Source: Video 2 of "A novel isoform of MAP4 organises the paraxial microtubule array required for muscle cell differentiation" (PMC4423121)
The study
The authors use mouse C2C12 myoblasts, which can be induced to differentiate into muscle cells in culture, to examine how microtubules are arranged, grow and behave at different stages, and what motor proteins and microtubule-associated proteins contribute.

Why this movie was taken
It is part of the basic description of microtubules before differentiation is induced. The live cell is an undifferentiated C2C12 myoblast expressing photoactivatable GFP-tubulin (paGFP-Tubulin), which becomes fluorescent only where it is activated with 406 nm light. Bar-shaped regions were activated, placed perpendicular to the microtubules using co-expressed mCherry-Tubulin as a guide. Single greyscale panel, apparently the paGFP channel only; bright signal after activation reports activated tubulin. Deltavision microscope, 37°C, images deconvolved. The printed clock runs from -10.20 s to 300.26 s over 87 frames; negative times are presumably before activation (zero is not defined in the paper). Scale bar 10 µm.

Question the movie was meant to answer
What happens over about 5 min to the position, shape and brightness of microtubule segments marked by photoactivation in an undifferentiated myoblast?

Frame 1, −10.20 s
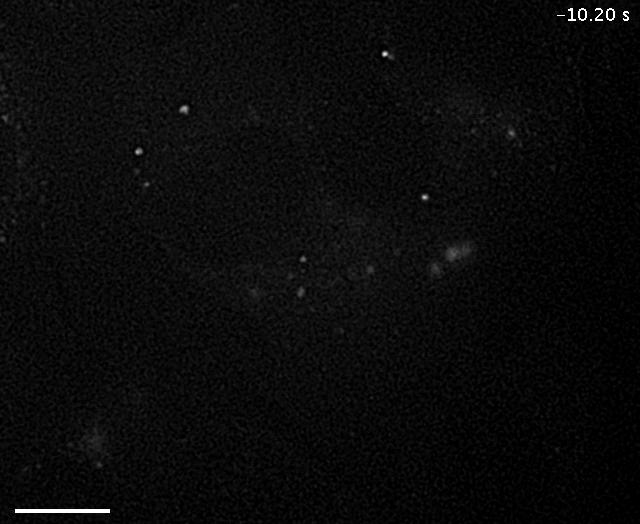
An undifferentiated C2C12 myoblast normally keeps a centrosome-anchored microtubule array, known from other work to radiate through the cytoplasm with plus ends mostly outward. Each microtubule is a polymer of αβ-tubulin dimers that exchanges subunits mainly at its ends: plus ends grow, switch to rapid shrinkage and may be rescued, while a soluble dimer pool feeds regrowth. The lattice between the ends keeps its subunits, so a mark placed there can act as a fiducial. If motors slide or bend microtubules, the mark should move or deform; if microtubules depolymerise through it, it should dim in place, with released dimers dispersing by diffusion. Sustained brightness in one spot would mean stable, anchored polymer, although bleaching also dims a mark.

At this moment the paGFP-tubulin is still in its dark state, so the array, presumably already assembled, is invisible: no filaments or bars rise above the background. The cell shows only scattered compact puncta and a few hazy patches. These are probably autofluorescent lysosomes or other vesicles, or small fluorescent aggregates, rather than microtubules, and they should not be mistaken for activated tubulin later. This near-dark baseline means that bar-shaped signal appearing after the 406 nm exposure can be attributed to newly activated tubulin.

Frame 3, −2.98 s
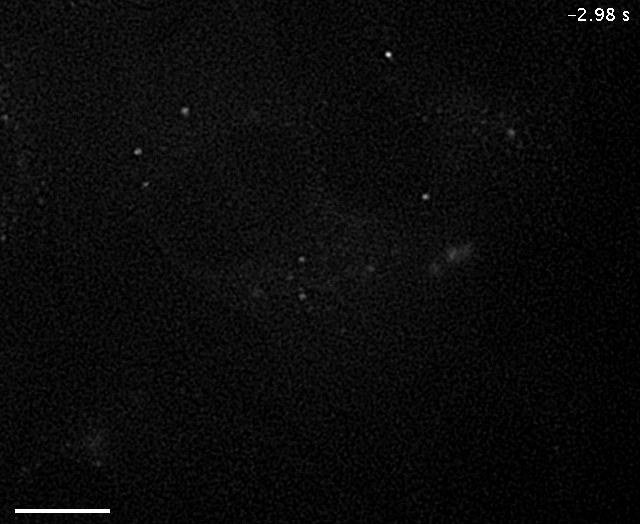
The paGFP-tubulin stays dark over these 7 s, so the array still gives no readable signal: no bar or filament appears, and the imaging light alone is not switching on a detectable amount of the reporter. Microtubule ends are presumably growing and shrinking throughout, but this channel cannot report it yet.

The background puncta mostly hold their places, with a few shifting by no more than about half a micron. That fits vesicles jostling in crowded cytoplasm, and no long, directed transport run is visible. Because most neighbours stay put, the cell as a whole is not drifting appreciably, which will help when judging whether marked microtubules move. The hazy patches and several puncta fade in place, probably through bleaching of autofluorescence or a slight focus change. The same bleaching could affect activated paGFP, though at its own rate, so later dimming of a mark cannot be read as depolymerisation alone.

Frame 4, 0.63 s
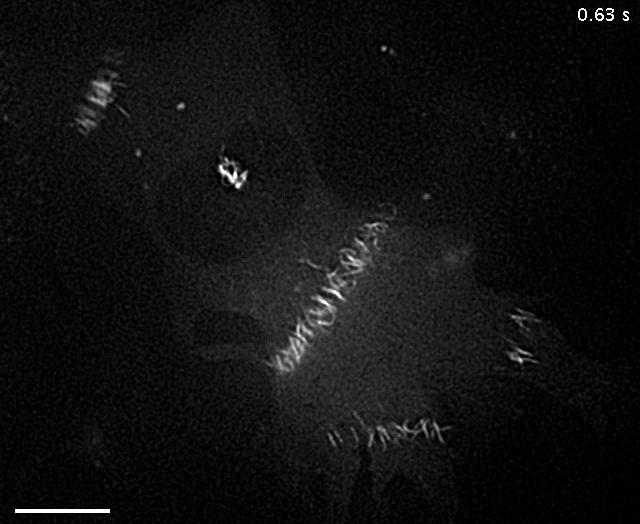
Photoactivation has switched on paGFP-tubulin across the already assembled array, so short lengths of individual microtubules now stand out in five places. In the longest bar, about 18 µm, many segments 2-4 µm long lie side by side, mostly crossing the bar. They are lattice marks: polymer this dense could not have assembled in under 4 s.

Many segments are curved, hooked or nearly looped, so these microtubules bear bending forces, perhaps from motors, actomyosin or growth against obstacles. The small bright tangle may be a denser, more contorted part of the array, though stronger local activation would look similar. A few segments already lie just outside their bars; early sliding is possible, but spillover of the activating light is not excluded.

A faint haze now reveals the cell body and its extensions well beyond the bars. This is probably activated soluble dimer, which diffuses micrometres within seconds, whereas the polymer holds its signal locally.

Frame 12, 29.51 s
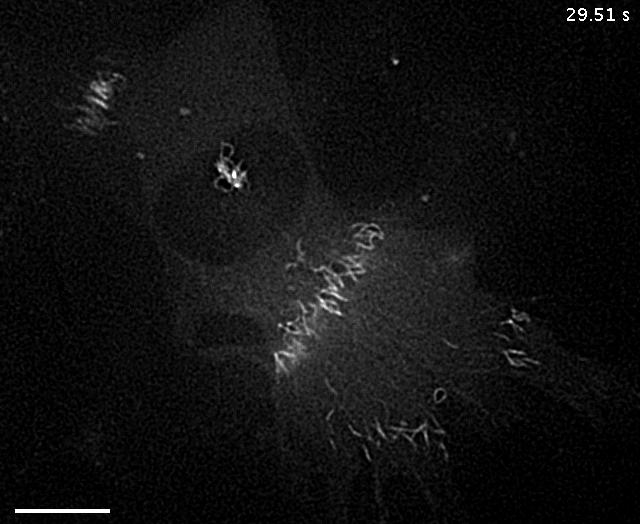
Individual microtubules are being moved and bent within seconds, each on its own, so the bars are losing their order even though the cell and the bars as a whole stay in place. One marked segment has left the bar near the right-hand extension by 8 s at roughly 0.5 µm/s, then slows, and by 30 s lies about 6 µm away toward the cell interior. Treadmilling cannot carry a lattice mark, so the polymer itself is sliding. The speed and stop-start motion suggest motors, with kinesin-1 and dynein as candidates.

In the lower bar, a segment bows out, hooks and curls into a ring about 1.3 µm wide, as expected if a filament is pushed while its front is held. Neighbouring segments spread both ways. Another loop rises from the tangle, which lies across the tubulin-poor nucleus at a notch in its outline; whether it is above or below the nucleus cannot be told.

The long bar has thinned and developed gaps, through dispersal and probably some depolymerisation. Faint new filaments in the extensions may be activated dimers joining growing ends.

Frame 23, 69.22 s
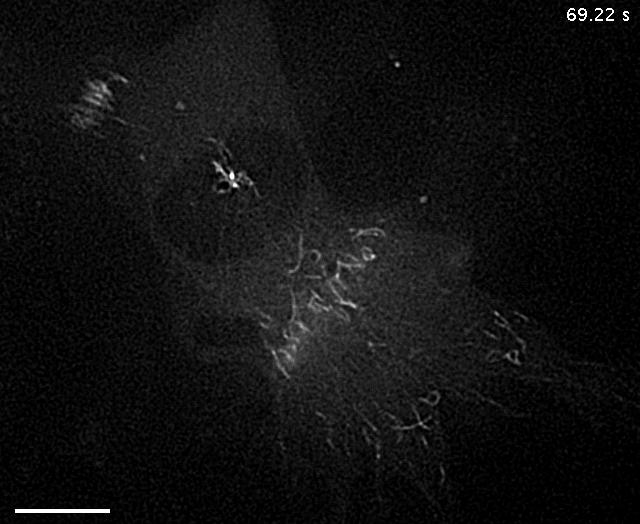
The myoblast keeps sliding and bending its microtubules in several directions, and the bends prove reversible. The ring beside the lower bar opens by 37 s into a hook on a lengthening stem, then curls again near 62 s. It was therefore a flexed, intact filament storing elastic energy, with the driving force or anchorage changing within seconds.

Segments leave the long bar toward the nucleus and, by 62 s, also away from it, while two from the lower bar run outward into the lower extension. Opposed motors or mixed filament polarity could explain this. The bar on the far side of the nucleus stays largely parallel, although one segment slides inward and the inner edge curls into a hook; crosslinking or anchoring may hold the rest.

The isolated segment that slid earlier runs on to about 10 µm from its bar by 40 s, then turns and dims. A fainter mark probably lingers there until about 58 s, so tilting out of focus is likelier than sudden depolymerisation. The haze thins near the long bar and rises beyond the nucleus, as expected for soluble activated dimers spreading through the cell. Faint filaments in the right extension, longer than the original marks, suggest that some of these dimers join growing polymer.

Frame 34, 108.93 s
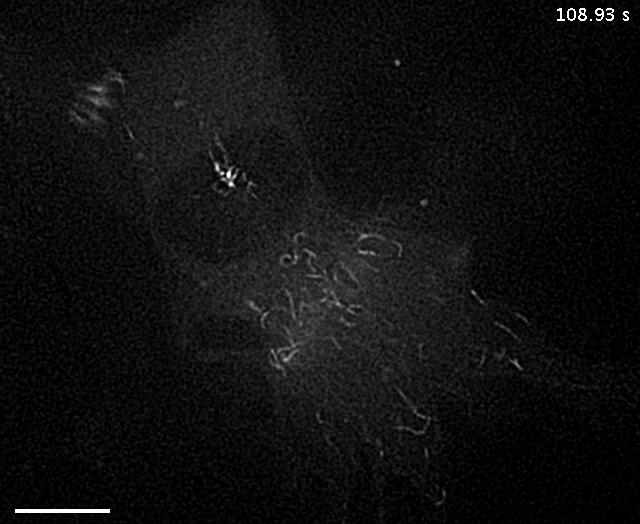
The myoblast keeps applying local, changing forces to its microtubules, so the long bar breaks up into scattered, differently oriented segments. Mid-bar segments bow into an almost circular outline about 3.5 µm wide by 91-94 s, which has opened by 109 s. Next to the lower bar, the curl closes into a ring at 76 s and kinks by 84 s; by 109 s a longer bent outline reaches inward, perhaps formed by more than one filament. Another segment from that bar runs outward instead, covering about 6 µm since activation; it reaches the far end of the lower extension by about 98 s and is hooked there at 109 s, as if pushed against the cell edge. Purified microtubules stay nearly straight over such lengths, so thermal motion alone cannot explain these curves; motors pushing on partly held filaments probably can.

In the right extension, the looped tangle opens, and most segments now lie roughly along the extension. One slides about 6 µm inward in 36 s, near 0.2 µm/s, well ahead of its neighbours.

The far-side bar develops gaps, though most segments remain parallel. Marks are fewer and dimmer overall, combining turnover, bleaching and loss of focus, yet many survive, so their polymer has lasted over 100 s.

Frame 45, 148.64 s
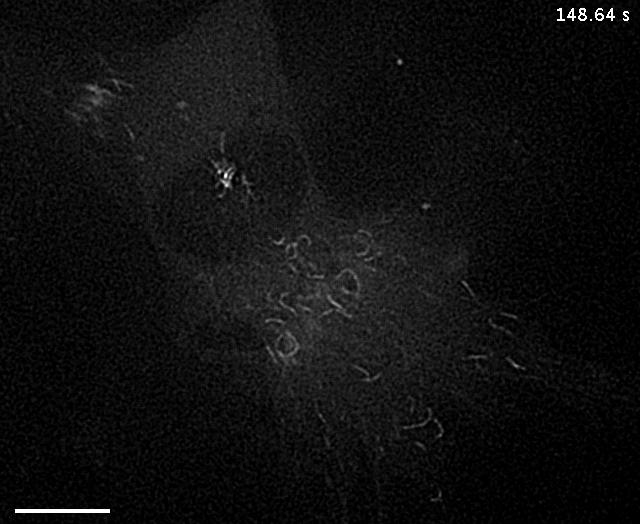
Forces in the myoblast repeatedly bend and release microtubules at the same sites, so deformation is a continuing cycle rather than relaxation from the activation pulse. At the lower end of the long bar, crossed segments close into a ring about 2.5 µm wide by 123 s; it opens into straighter pieces by 134-141 s, and a ring is back by 149 s. Mid-bar, an arch narrows to a hairpin, then curves into a nearly closed oval. Overlapping filaments could complete such outlines, so one microtubule need not form each ring. In LLC-PK1 epithelial cells, stretches of microtubule are driven, mainly by dynein, toward transient pinning points, and the bends relax when the point lets go (PMC4790857); a local snag or crosslink probably acts in the same way here.

Transport also continues: a small hooked mark, probably two crossing filaments, has moved nearer the nucleus. In the right extension, segments stay roughly aligned while one shifts inward by about 1 µm. The tangle over the nucleus flexes but barely travels, perhaps because it is entangled or crosslinked. Faint filaments several micrometres long in the lower extension fit activated dimers added to growing polymer.

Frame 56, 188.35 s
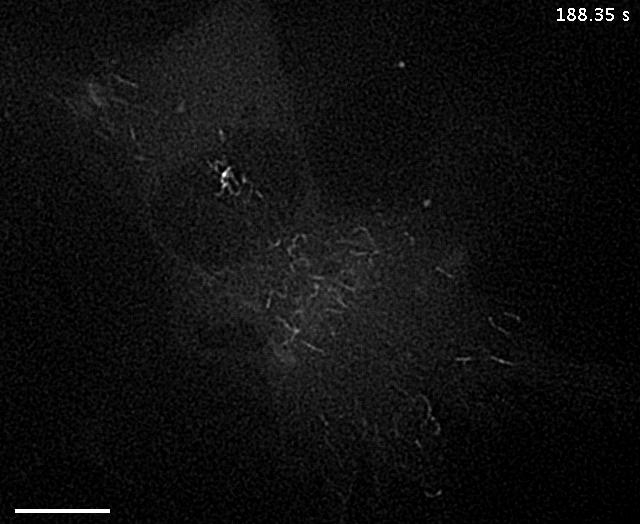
Transport and bending remain active in the myoblast more than three minutes after activation, so dispersal of the bars is ongoing. One limb of the small hook below the long bar, probably a separate filament, slides 4-5 µm back toward the bar by 163-167 s, roughly 0.3 µm/s and nearly straight, then backs up and advances again by about 1 µm. A motor engaging and then meeting a load or crosslink would explain this; cytoplasmic flow is less likely, since neighbours do not follow. In the right extension, inward movement is slower: the innermost segment covers about 3 µm in 40 s.

Both loops unwind. The mid-bar oval breaks into short, straighter pieces by 170 s, and the lower ring opens to a hook, curls again, then ends as crossed segments. Filament elasticity probably straightens them once the driving force or anchorage gives way.

The lower bar's branched outline becomes an arc with a small curl. Signal keeps fading, but sharp marks persist, so some lattice has survived for over 180 s.

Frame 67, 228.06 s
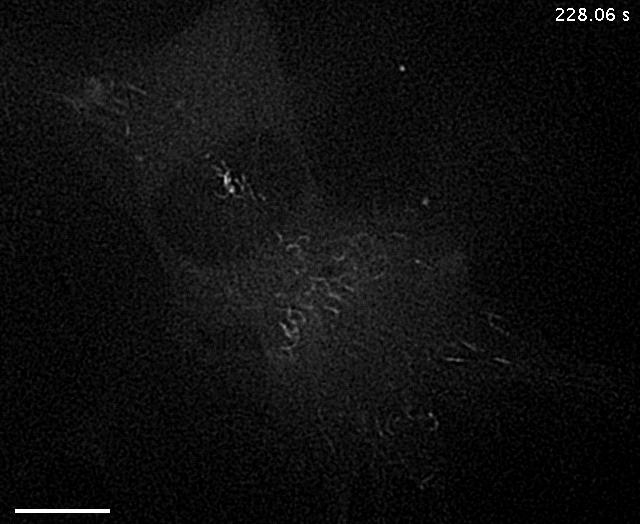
The myoblast's microtubules now gather as well as scatter, so motor-scale forces are not simply dispersing the marks. Toward the lower end of the long bar, a neighbouring segment arches by 196 s. A closed loop then appears on the crossed filaments at 203 s, opens within about 4 s, and by 221-228 s several curved segments lie crowded together. This loop lies about 3.5 µm farther up the bar than the rings of 123-149 s, so one fixed snag does not explain all the buckling; restraints such as crosslinks or dense cytoskeleton probably form, let go or move along with the filaments.

In the right extension, what looked like one bent segment was probably two overlapping filaments: one shifts about 2-3 µm inward while its partner stays nearly put. Such independent motion favours sliding over bulk flow.

The lower bar's arc stretches into a tall arch, then only a small hook and faint arcs remain. The arch at the nuclear end of the long bar also fades, while equally exposed marks beside the nucleus persist. Local depolymerisation or loss of focus therefore probably adds to bleaching. The tangle over the nucleus still barely travels.

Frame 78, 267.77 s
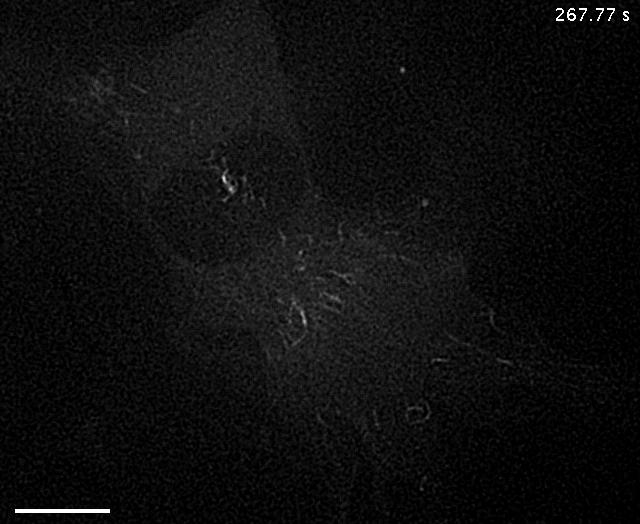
The myoblast still winds and unwinds microtubules more than four minutes after activation, so deformation shows no sign of running down. The crowded segments toward the lower end of the long bar line up as straighter pieces by 243 s, curl into ring-like outlines from 246 to 261 s, then open into a curved arc about 5 µm long. Several overlapping filaments may form that arc. These loops form close to where the 203 s loop lay, so repeated loading and release around one restraint fits this stretch.

The lower bar's hook folds and closes into a ring about 2 µm wide by 253 s, which lasts through 268 s, so here drive and restraint are probably nearly balanced. Sharp marks return here and at the nuclear end of the long bar, making focus changes likelier than depolymerisation for part of the earlier fading.

In the right extension, one segment creeps about 1.5 µm inward while its neighbour barely moves, again favouring independent sliding. The tangle over the nucleus dims but stays put.

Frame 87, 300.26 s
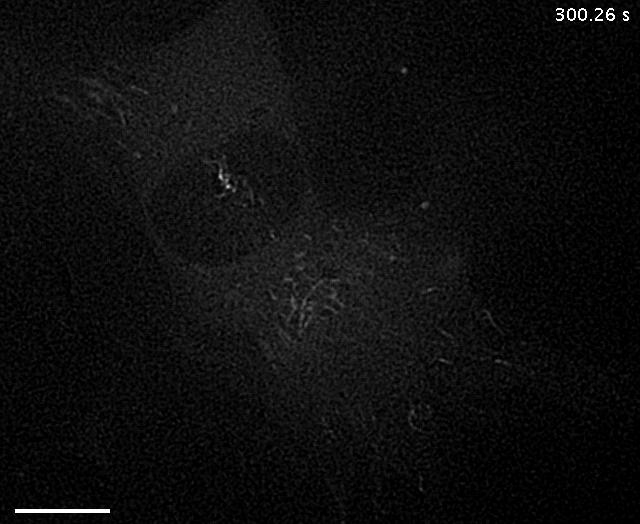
The myoblast's microtubules are still being slid and bent five minutes after activation, so nothing suggests that the forces are running down. At the lower end of the long bar, overlapping filaments form an eye-shaped loop by 271 s, cross by 279 s, and end as a bundle-like cluster of roughly aligned pieces. A mid-bar segment, nearly straight at 271 s, arches over toward that cluster, consistent with filaments being pushed into the same snag.

The lower bar's ring crumples by 286 s and reopens as a hook, so its apparent balance of drive and restraint was temporary. In the right extension the inward creep has nearly stopped, while a bent neighbour straightens.

Faint, splayed filaments resolve again in the far-side bar, which fits a focus change better than new assembly. Overall, the bars lose order mainly through independent, probably motor-driven movement; fading mixes turnover, bleaching and focus. Surviving sharp marks suggest that some lattice persists for five minutes.

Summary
The undifferentiated myoblast continually moves and deforms its microtubules, each largely independently of its neighbours. The lattice keeps its tubulin dimers, so activated paGFP-tubulin serves as a fiducial mark. The array was dark until −2.98 s; by 0.63 s, five groups of short, often curved segments were marked. By 8 s one segment had slid out at about 0.5 µm/s, and by 29 s a filament beside the lower bar had curled into a ring. Rings and arches then opened and re-formed over seconds to tens of seconds, so these filaments were flexed rather than permanently bent. By 109 s the long bar had broken into scattered, differently oriented segments. Sliding and looping continued at an undiminished pace to 300 s, while the cell stayed in place. Motors pushing filaments against partial, changing restraints probably explain this. Activated tubulin haze fell near the long bar and rose beyond the nucleus until about 90 s, as soluble dimers spread; faint new filaments probably incorporated some. Marks dimmed throughout, but sharp segments remained at 300 s.

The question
For position and shape, the movie answers clearly: marked segments leave their bars individually and in different directions, and they bend, loop and straighten repeatedly. Comparing 29.51, 108.93, 228.06 and 300.26 s shows the long and lower bars losing order; the ring at 29.51 s and the arches at 108.93 s show bending. By 300 s about half of the resolved filament signal lies more than 1 µm outside the original marks. The effect is uneven: the tangle over the nucleus barely travels, and the far-side bar keeps its parallel order longer than the long and lower bars. For brightness the answer is partial. Marks fade and become fewer, but depolymerisation, bleaching and focus loss cannot be separated, so turnover cannot be calculated. This cell alone cannot identify the force generators. In the study's companion movies, marks in a dynein-depleted myoblast stay in their bars (about 4% lie more than 1 µm outside at 300 s), whereas in a Kif5b-depleted one they scatter nearly as much as here by 180 s (about 36% against 45%). That points to dynein, but it is one cell per condition.

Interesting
1. Filaments loop repeatedly toward the lower end of the long bar, first at one place (123–149 s), then about 3.5 µm farther up the bar (203–271 s). Restraints could hold them briefly while motors push, as dynein bends microtubules against transient pinning points in LLC-PK1 cells (PMC4790857). Recurrence is clear; the mechanism is a guess. Imaging actin and intermediate filaments, laser-cutting loops, and inhibiting dynein acutely while loops form would test it.

2. The tangle over the nucleus flexes but shifts by only about a micrometre in five minutes. It sits at a notch in the nuclear outline, with strands splaying from a nearly fixed core, so attachment to a centrosome, nuclear-envelope linkage, crosslinking or simple entanglement could restrain it. I am fairly sure of the low mobility, but not the cause, or whether it lies above or below the nucleus. A centrosome marker, volumetric imaging and disruption of nesprin–KASH links would help.

3. In the right extension, several segments slide inward, one by about 6 µm between 69 and 105 s, while close neighbours barely move; in the lower extension a segment runs about 6 µm outward by 98 s and stays hooked near the far end. Local filament polarity or uneven anchoring could set the direction in each place. Both movements are clear, but any general bias is uncertain with so few segments. Activating many extensions while tracking EB comets would relate sliding direction to polarity.

